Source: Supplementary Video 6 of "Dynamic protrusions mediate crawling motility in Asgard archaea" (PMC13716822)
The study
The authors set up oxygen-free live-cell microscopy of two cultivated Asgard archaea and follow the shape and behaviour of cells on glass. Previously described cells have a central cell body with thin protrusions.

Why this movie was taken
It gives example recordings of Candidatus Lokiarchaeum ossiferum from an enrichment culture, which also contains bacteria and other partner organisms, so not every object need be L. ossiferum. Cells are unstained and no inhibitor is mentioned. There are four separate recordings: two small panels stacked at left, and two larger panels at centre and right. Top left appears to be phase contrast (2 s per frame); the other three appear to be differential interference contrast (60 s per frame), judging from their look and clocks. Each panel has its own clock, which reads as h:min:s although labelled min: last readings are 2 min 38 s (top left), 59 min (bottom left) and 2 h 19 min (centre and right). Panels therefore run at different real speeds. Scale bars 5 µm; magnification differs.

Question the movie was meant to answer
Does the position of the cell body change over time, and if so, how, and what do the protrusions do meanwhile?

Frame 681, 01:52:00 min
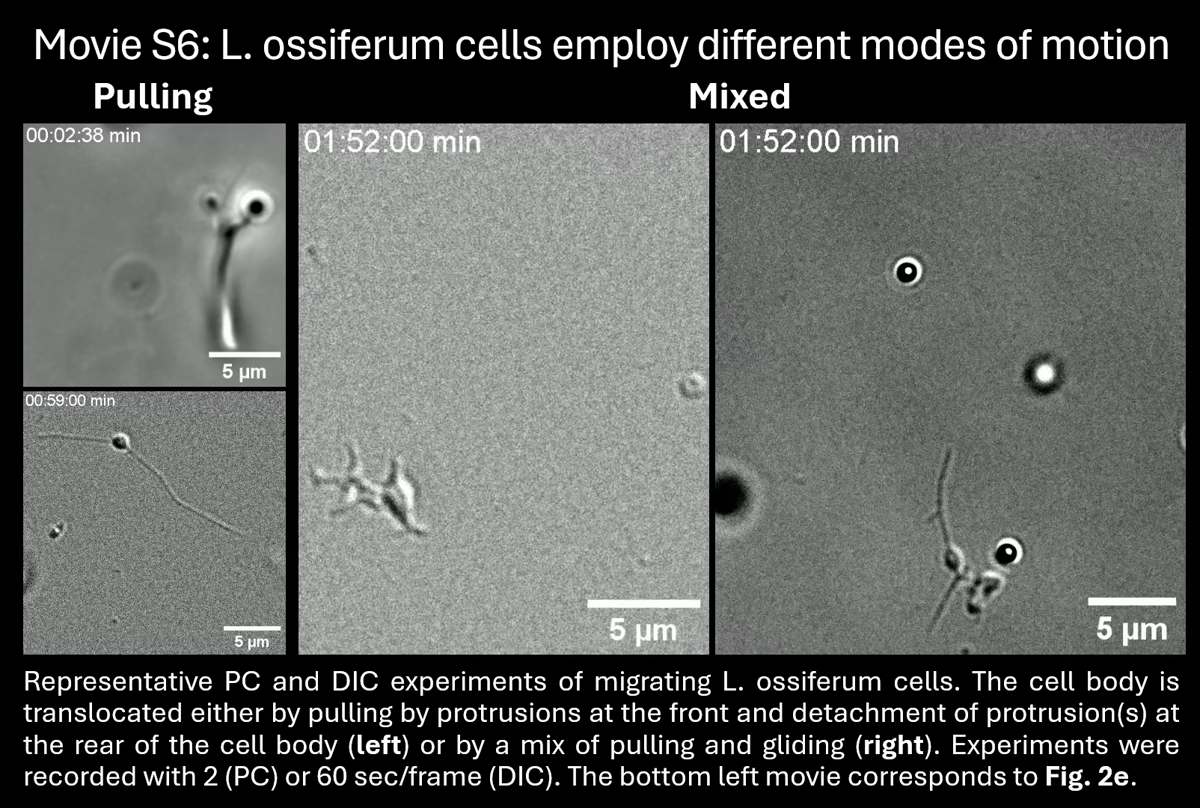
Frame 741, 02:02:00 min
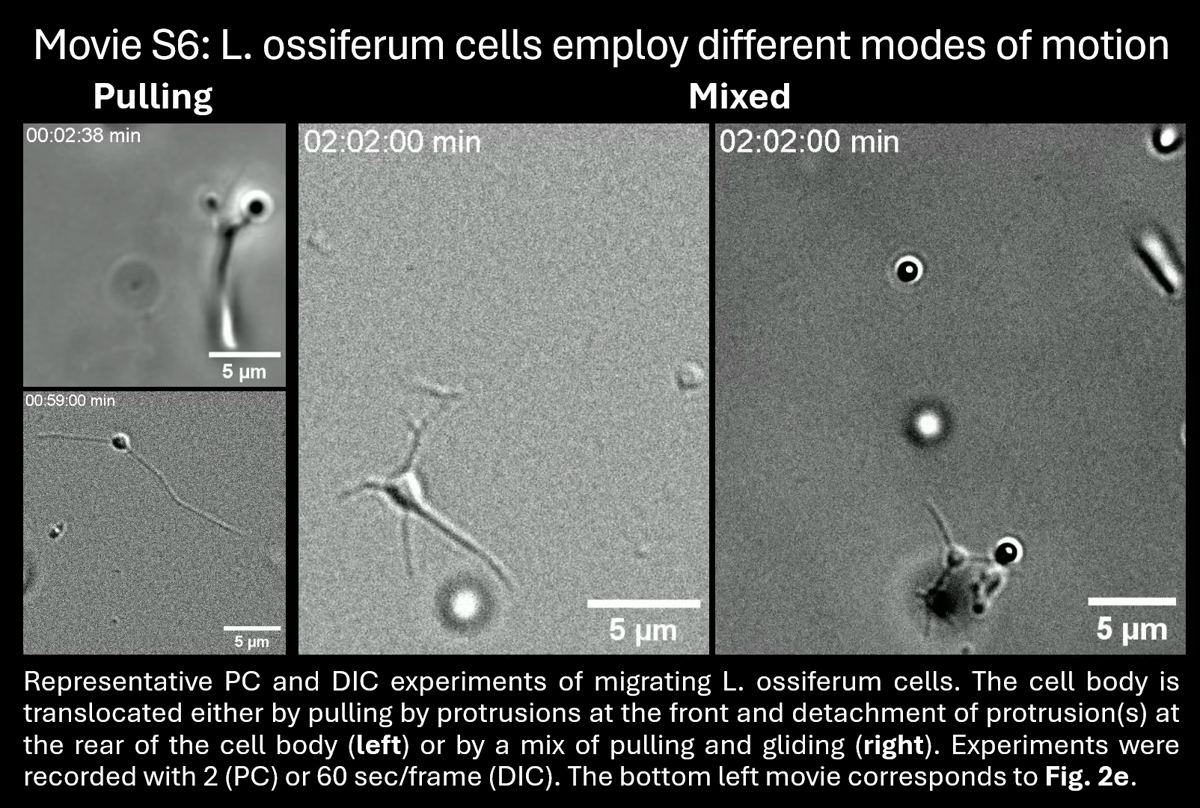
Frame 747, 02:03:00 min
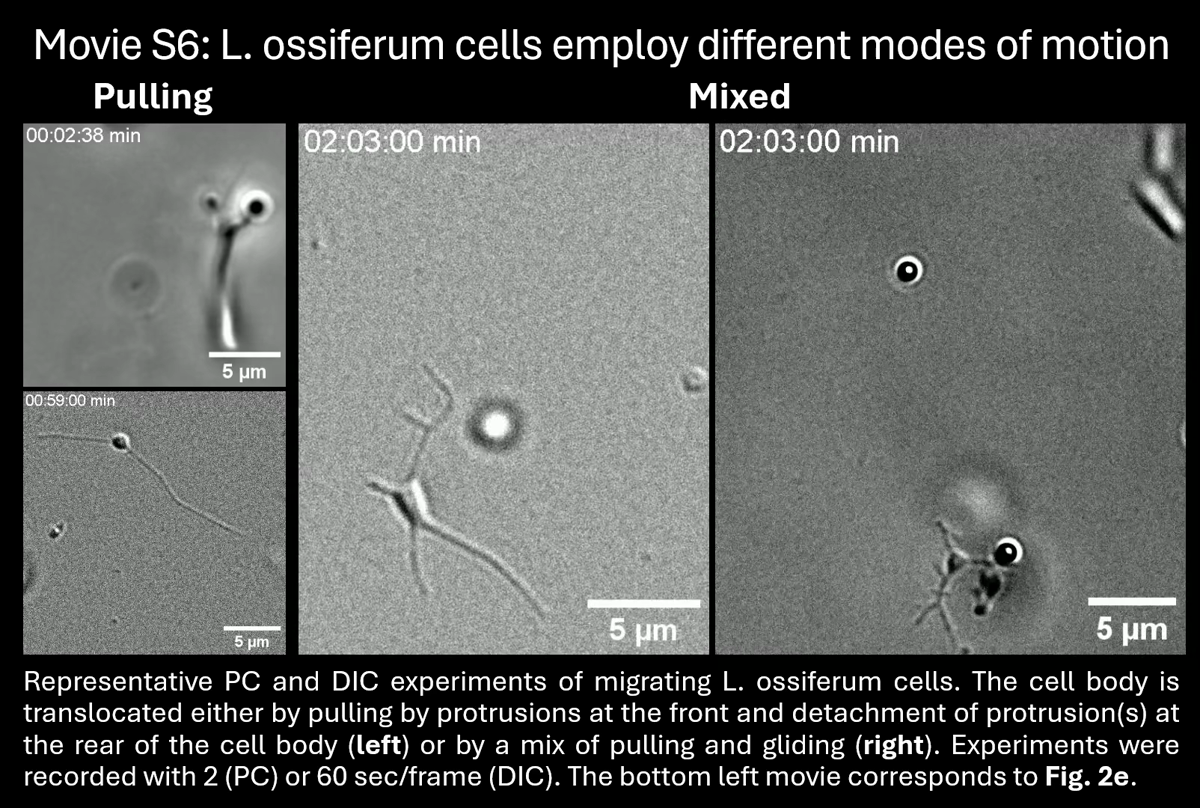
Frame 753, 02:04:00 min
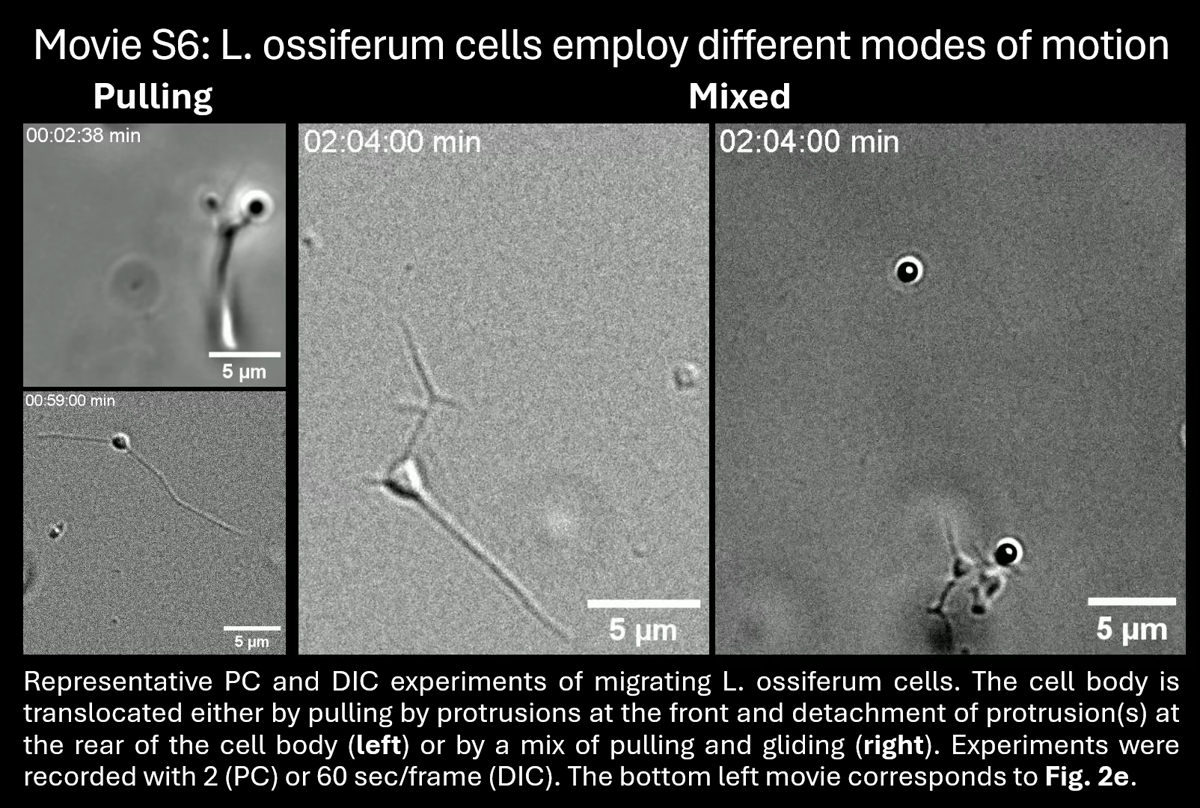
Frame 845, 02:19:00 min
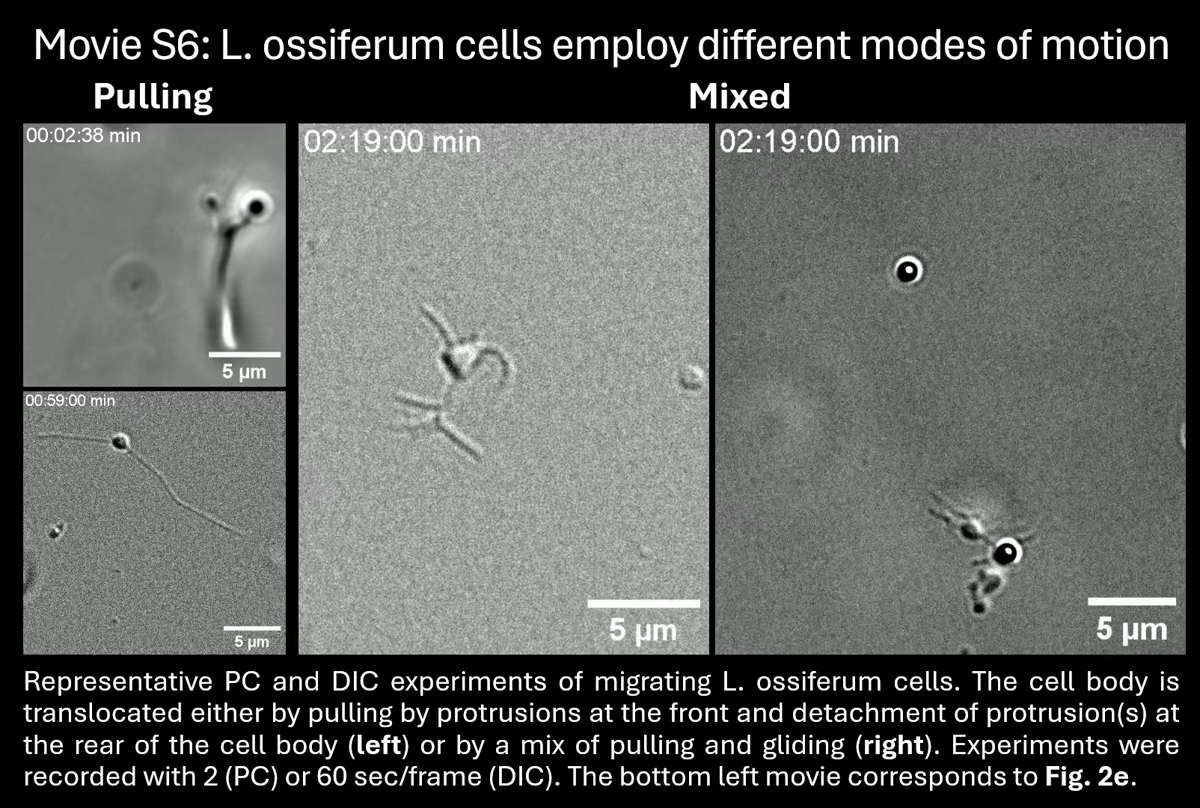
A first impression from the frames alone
Forward travel is undone by a long backward jump when the leading arm is lost. Seen: the body advances about 6 um along its long lower-right arm by 2:08. Within the next minute that arm is gone and the body is more than 5 um back toward the upper side, whose far end has hardly moved, with a curled end. This is the mirror image of rear release: the trailing strand apparently stores enough tension, or contracts fast enough, to recover nearly all the travel. Inference: front grip failure with elastic recoil, although active retraction or cytoplasm returning through the strand also fit.

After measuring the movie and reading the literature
Losing its front grip throws a crawler backwards
In one event in one cell, a crawling Asgard archaeon whose body had slid about 6 µm towards one long arm lost that arm and, within one minute, was back near its other, still-attached arm, at a new spot rather than where it had started.

Two tests the claim needs could not be run. The whole return lies within one 60-s interval, so neither the order of release and reversal nor elastic against active return can be told. The case is one event in one cell; no second setback was found in four other movies, two of them only sampled.

Lokiarchaeum ossiferum crawls by anchoring thin arms to glass and drawing its body along them. The first reader saw a cell move several micrometres along a long arm, lose that arm and jump back.

The jump is real. The central cell advanced 6.4 µm from 2:04 to 2:08, then moved 5.9 µm in one minute, the largest of 139 steps (median 0.34 µm). Drift was at most 0.25 µm. The advance looks like a bead sliding on a strand: from 2:05 to 2:08 the leading arm shortened from 9.0 to 3.6 µm while the trailing arm lengthened from 8.0 to 12.5 µm, their sum staying near 16 µm. At 2:09 the leading arm was gone, the sum was 7.0 µm, and the strand between body and upper branch had shrunk from 8.1 to 1.8 µm, while the upper end moved about 0.7 µm.

Two corrections. The body did not return to where it began: it lay 5.0 µm from its 2:04 position, and the jump pointed 48 degrees off the reverse path, undoing 62% of the advance by projection. And the leading end had begun to draw back by 2:07, before the jump.

Front grip loss followed by shortening of the held arm fits best (inferred). Three release jumps filmed at 2 s look similar: about 6.2 µm in 10 s in the top-left panel and two in Video 7, the larger 1.9 µm in one frame. All three went forward or towards the holding arm. Only 1 of 12 large steps in the central cell was a setback after an advance.

Elastic recoil is not established. The average speed falls within the authors' fast retraction, 11.4 ± 6.1 µm per minute, so active retraction is enough. The segment ended shorter than before the advance, which speaks against a simple spring (inference).

The paper already attributes sudden displacements to detachment and pulling, cites this movie, and likens the arms to adhesive springs; a referee wrote the same. Its figures could not be opened. What is left as new is the direction: front failure that costs travel. Reversal by competing protrusions is known in animal cells, slingshot jumps in fibroblasts and bacteria. Modest interest.

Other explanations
Rivals 1 and 2 can overlap with the main explanation, so the figures do not sum to one.

1. Active fast retraction or reabsorption of the upper strand, with no stored tension. For: speed fits the paper's fast class; segment ended shorter than before. Against: only that 2-s release jumps elsewhere were quicker (about 37 µm/min over 10 s). About 40% as main driver; untested.

2. The lower arm was pulled into the body first, then the body was drawn up. For: it shortened throughout and its end had drawn back by 2:07. Against: 3.6 µm remained at 2:08. About 18%.

3. Cytoplasm flowed back through the strand and the body re-formed near the branch. For: bead-like sliding at near-constant summed length. Against: the sum fell from 16.1 to 7.0 µm and no empty strand is left. About 8%.

4. Flow or a passing particle knocked the cell off. Against: the upper tip and static particle stay put and nothing large is near the cell. 60-s sampling could miss it. About 5%.

5. Artefact (drift, splice, another cell). Against: drift at most 0.25 µm, continuous upper branches, single cell. Under 2%.

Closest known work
Nearest: PMC13716822 (source, opened): same organism, same movie, same release-and-pull with a spring analogy. Left as new: one example in which the front arm is the one lost, costing most of an advance.

PMC11062138 (opened, passages): review of mesenchymal cells on 1D lanes; protrusion competition through membrane tension with clutch slippage causes direction reversal. Nearest for front-slip reversal. Differs: animal cells and slower.

PMC6414652 (opened, passages): fibroblast slingshot migration. Trailing adhesion failure releases stored energy and the body jumps forward; it cites chick fibroblasts on glass, where tension was thought to recoil the cell body on tail detachment. Differs: rear release, matrix stores the energy.

PMC4263163 (opened, passages): Pseudomonas pulls and slingshots with type IV pili, slingshots about 20 times faster. Differs: pili, bacteria.

PMC9834061 and PMC7015854 (search hits, not opened): earlier Asgard cell descriptions.

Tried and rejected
- First tracker locked on the panel edge; replaced with a filtered tracker and checked on images.
- Search for a second setback in the central cell: two other steps (1.98 µm at 0:39, 2.10 µm at 1:00) oppose the prior 4-min displacement, but that was under 0.8 µm, so they are not setbacks after an advance. The 3.4 µm step at 1:34 ran towards the long attached arm.
- Right panel of the main movie: a forward jump is seen by eye between frames 177 and 183, with the body moving towards its lower arm; not measured. Bottom-left panel not tracked.
- Video 7 left: steps at frames 593-597 and 847-851 were passing particles; the apparent reversal at 317-319 was defocus; jumps at 283 and about 309 are forward rear releases.
- Video 3 left and centre: no 2-s step over 0.6 µm. These bodies stayed near their places, so this shows low jitter but not a test of front loss.
- Exponential versus constant-speed return: cannot be tested, the return fits in one interval.
- The 2:04 upper-arm length of 3.1 µm was discarded because the trace missed faint branches.

